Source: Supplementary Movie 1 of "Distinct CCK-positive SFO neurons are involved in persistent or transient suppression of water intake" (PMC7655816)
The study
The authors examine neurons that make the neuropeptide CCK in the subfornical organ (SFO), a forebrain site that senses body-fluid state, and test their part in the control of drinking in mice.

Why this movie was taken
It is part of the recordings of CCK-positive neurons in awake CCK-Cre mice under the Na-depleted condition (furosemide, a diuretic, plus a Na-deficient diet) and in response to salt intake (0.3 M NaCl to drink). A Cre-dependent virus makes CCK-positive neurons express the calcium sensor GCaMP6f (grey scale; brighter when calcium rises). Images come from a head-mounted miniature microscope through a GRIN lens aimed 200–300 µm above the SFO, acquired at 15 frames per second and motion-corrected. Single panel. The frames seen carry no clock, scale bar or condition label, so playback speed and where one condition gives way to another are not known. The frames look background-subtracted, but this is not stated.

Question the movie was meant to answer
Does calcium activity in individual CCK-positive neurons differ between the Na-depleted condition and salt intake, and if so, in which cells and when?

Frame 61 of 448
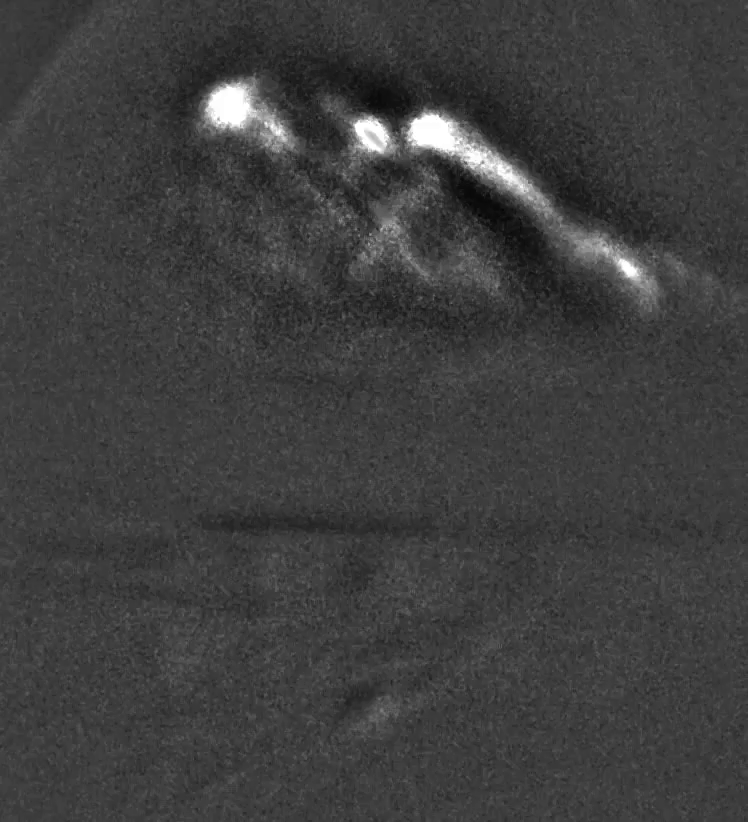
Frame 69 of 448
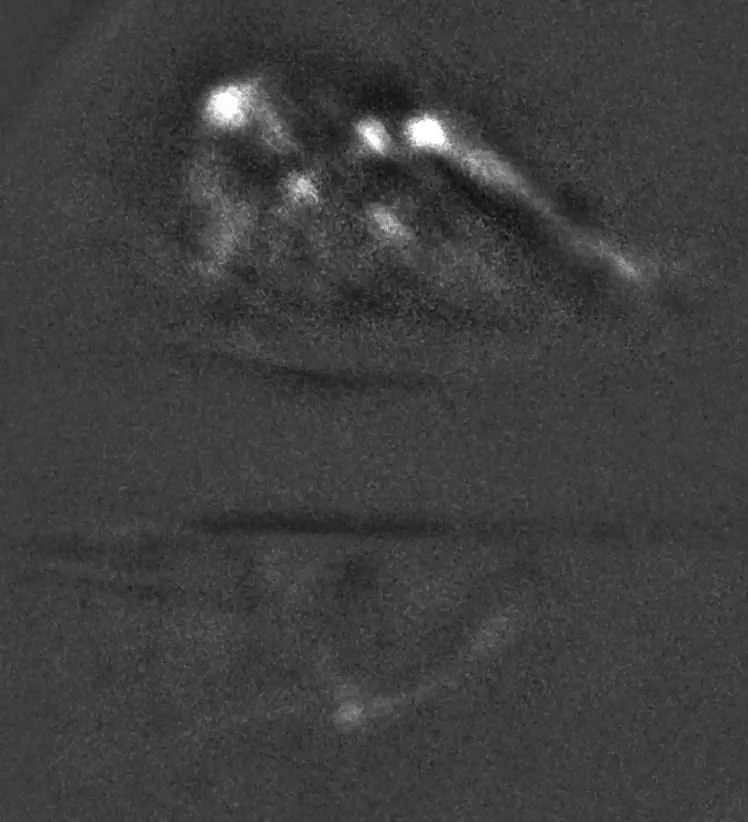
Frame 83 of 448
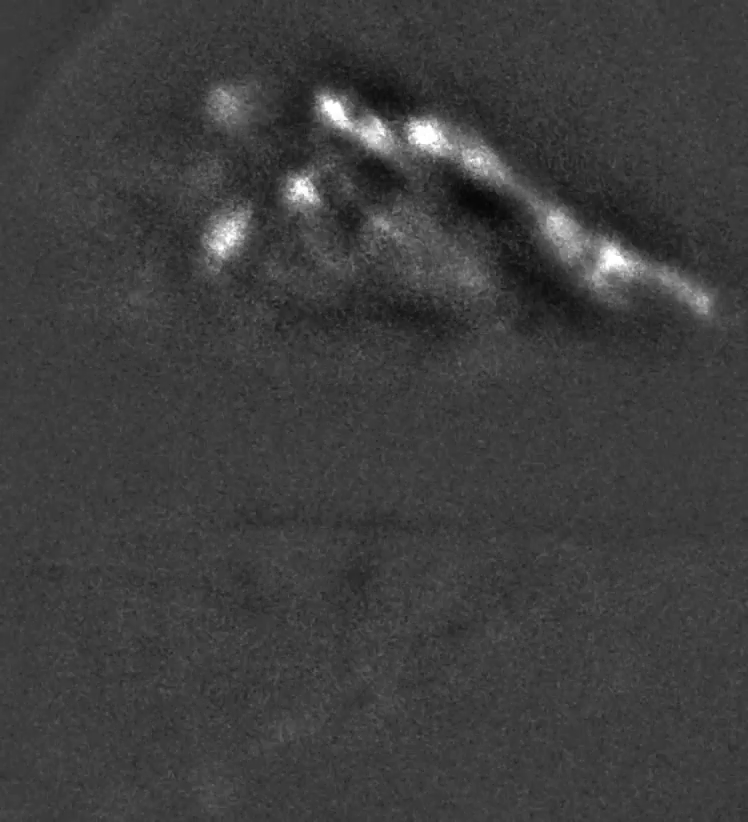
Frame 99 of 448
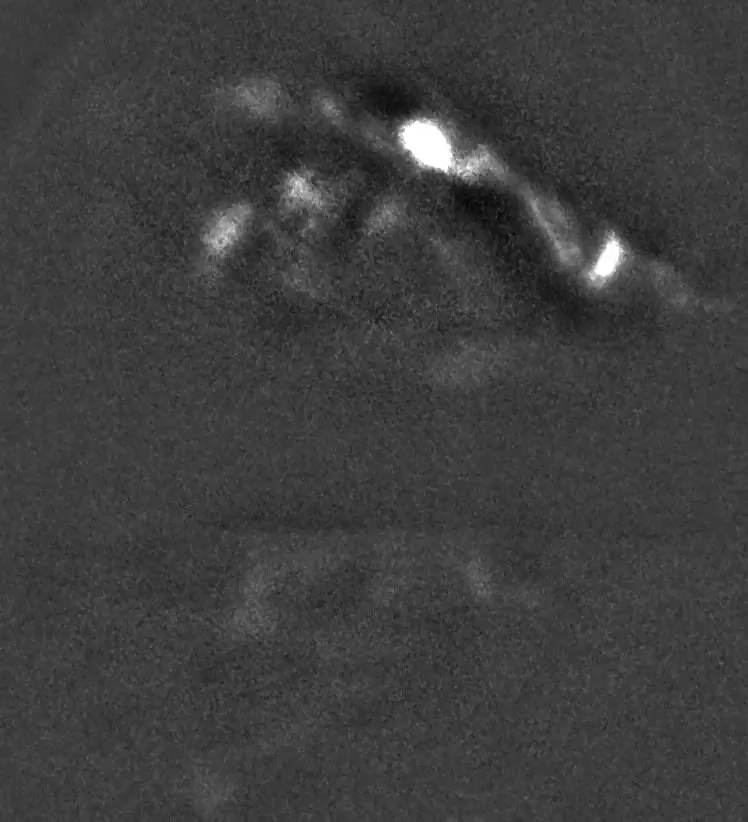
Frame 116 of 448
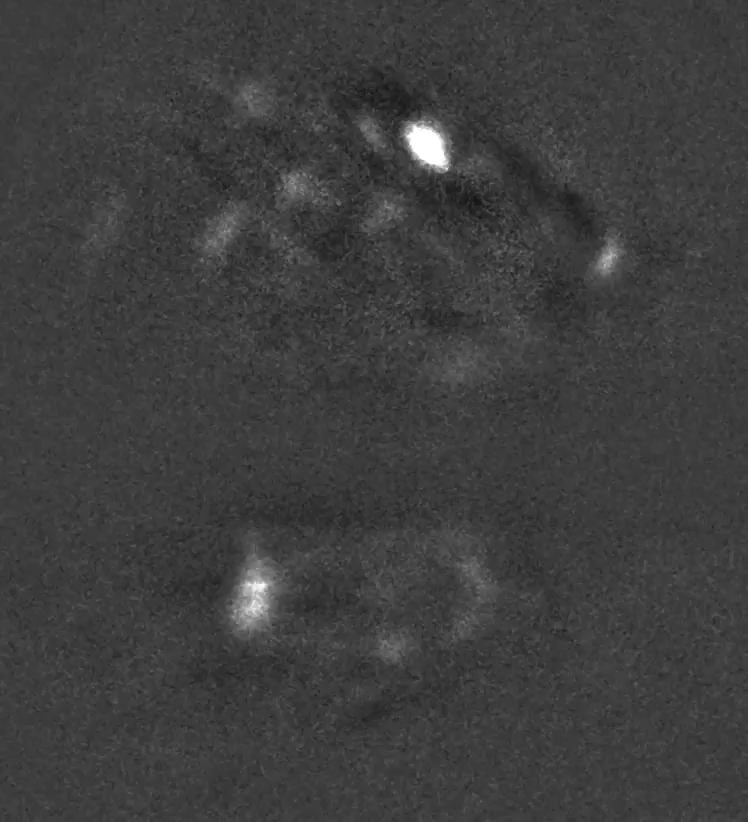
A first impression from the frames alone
The row bursts only in the depleted recording, but falls silent before the condition changes. The row's somata burst repeatedly under depletion (61, 83, 94-105, 127-171) and show no clear burst in the restored recording. This fits loss of a sodium-shortage drive. However, the row decays to faint traces by 182-195 and is already a dark track by 204-222, before the card. Depleted neurons can therefore become quiet without the condition change shown here. Possible explanations are slow cycling between active and silent states, a depleting or adapting local drive, or an unshown behavioural or sensory event. If the row cycles slowly, salt may lengthen the silent state rather than scale down each burst.

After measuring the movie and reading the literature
Salt-hungry CCK neurons pause between bursts
In one salt-depleted mouse, eight of nine measured spots along a row of CCK neurons flare and then fall to about the level seen after salt is restored before the depleted clip ends, which fits the on-and-off firing already drawn in the paper, although the cause of the pause is untested.

Mice short of sodium activate CCK neurons in the subfornical organ, which the authors propose hold back drinking. The first reader saw an oblique row of these neurons burst in the depleted clip and go dark before it ended.

What cannot be tested comes first: the clip stops during the pause, so nothing shows that the row would fire again, and there is no clock, behaviour or raw fluorescence. Cause and mechanism are untested.

What is seen: 9 of 9 spots along the row burst under depletion and 0 of 9 after restoration at a threshold of 25 grey levels, while 3 of 9 spots elsewhere do burst after restoration, so the measure works. In the last 19 depleted frames 8 of 9 row spots are quiet (7 or 9 of 9 at lower or higher thresholds), and these eight sit within about 7 grey levels of their restored values; the ninth is still decaying. The row mask is 51.1 then and 49.2 after restoration, against 148 at its peak. So the reader's refutation test is met for one spot only. Spots are not separated cells.

Several measurements go against a plain reading. Seven of nine spots outside the row are also quiet at the end, so the pause is not special to the row, although one new burst starts at frame 197. In 8 of 9 row spots the final quiet run is longer than any completed gap. The joint pause exceeds shuffled expectation in most versions (P = 0.002 to 0.013 in optical blocks), but not with the ninth spot included in blocks (P = 0.19) or at the low threshold (P = 0.054 to 0.15).

The dark track is probably a display effect: the clip means are near negatives (r = -0.91), as a shared subtracted mean would give. That processing is inferred. Dark then means below average, not inhibited.

I think bout-like firing cut short by the clip is the likeliest explanation, about 70%. A shared decline or slow cycle, or an unseen drinking event, remains possible. Whether salt lengthens silence cannot be asked when no row burst follows salt.

The paper already draws the substance. Fig. 5b, Fig. 3e,f and Supplementary Fig. 6b show single neurons switching on and off within seconds under depletion, and Fig. 5b shows sparse activity after NaCl. The text says 'persistently activated'. What is left is one unexplained pause in one row of one clip: a caution about reading short clip pairs, not a new finding.

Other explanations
1. Shared slow decline or cycling of the depleted population (about 15%). For: 8 of 9 row and 7 of 9 non-row ROIs quiet at the end, long final runs, shift tests. Against: a new burst begins at 197; A-D and E-G are not in phase (r about -0.4 to 0.1); no second cycle, so cycling is not shown.
2. Unshown drinking or sensory event (about 10%). For: Supplementary Fig. 6b,c draws a few seconds of lower group 1 activity after intake of salt or sucrose starts. Against: no behaviour in the clip; label says depleted.
3. Focus drift, bleaching or motion (about 5%). Against: steady empty field, zero-shift alignment of clip means, a new bright burst at 197. Bleaching of the brightest spots between clips cannot be fully excluded without raw fluorescence.
4. Filter halo: makes differences of a few grey levels unreliable (dark flanks at peak) but cannot make a dark track with no bright neighbour.
5. Salt lengthens silences rather than shrinking bursts: untestable; 0 of 9 row ROIs burst in the restored clip at threshold 25.

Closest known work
PMC7655816 (opened, source) is the nearest: same neurons, condition and salt comparison, with on-and-off firing drawn. Left as new: only that 8 of 9 ROIs of one contiguous row are quiet together at the end of one depleted clip, and that no silent-interval statistics are given.
PMC12041781 (opened by keyword): cites persistent sodium current as driving oscillations and bursting in SFO neurons; cell recordings, not CCK-identified, no depletion.
PMC10937250 (opened by keyword): review, SFO CCK neurons activated in sodium depletion; no single-cell dynamics.
Other hits read as titles and openings only.

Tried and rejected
Rejected: drift, field shift, splicing. First joint test with all nine ROIs gave zero quiet frames because E stays above threshold; leaving E out was post hoc, so both versions are reported at three thresholds and with optical blocks. Withdrawn from my first report: that earlier gaps are as long as the final pause (8 of 9 final runs are longer), and that neighbouring cells generally keep firing (2 of 9 non-row ROIs). Registration of late-depleted to restored image (-13,-5 pixels) was driven by different active cells; clip means align at zero. Real time: Movie 2 plays at 2x, not transferable, so durations stay in frames. Needed but impossible here: longer depleted recording, raw F, time stamps, behaviour, cell-separated traces.

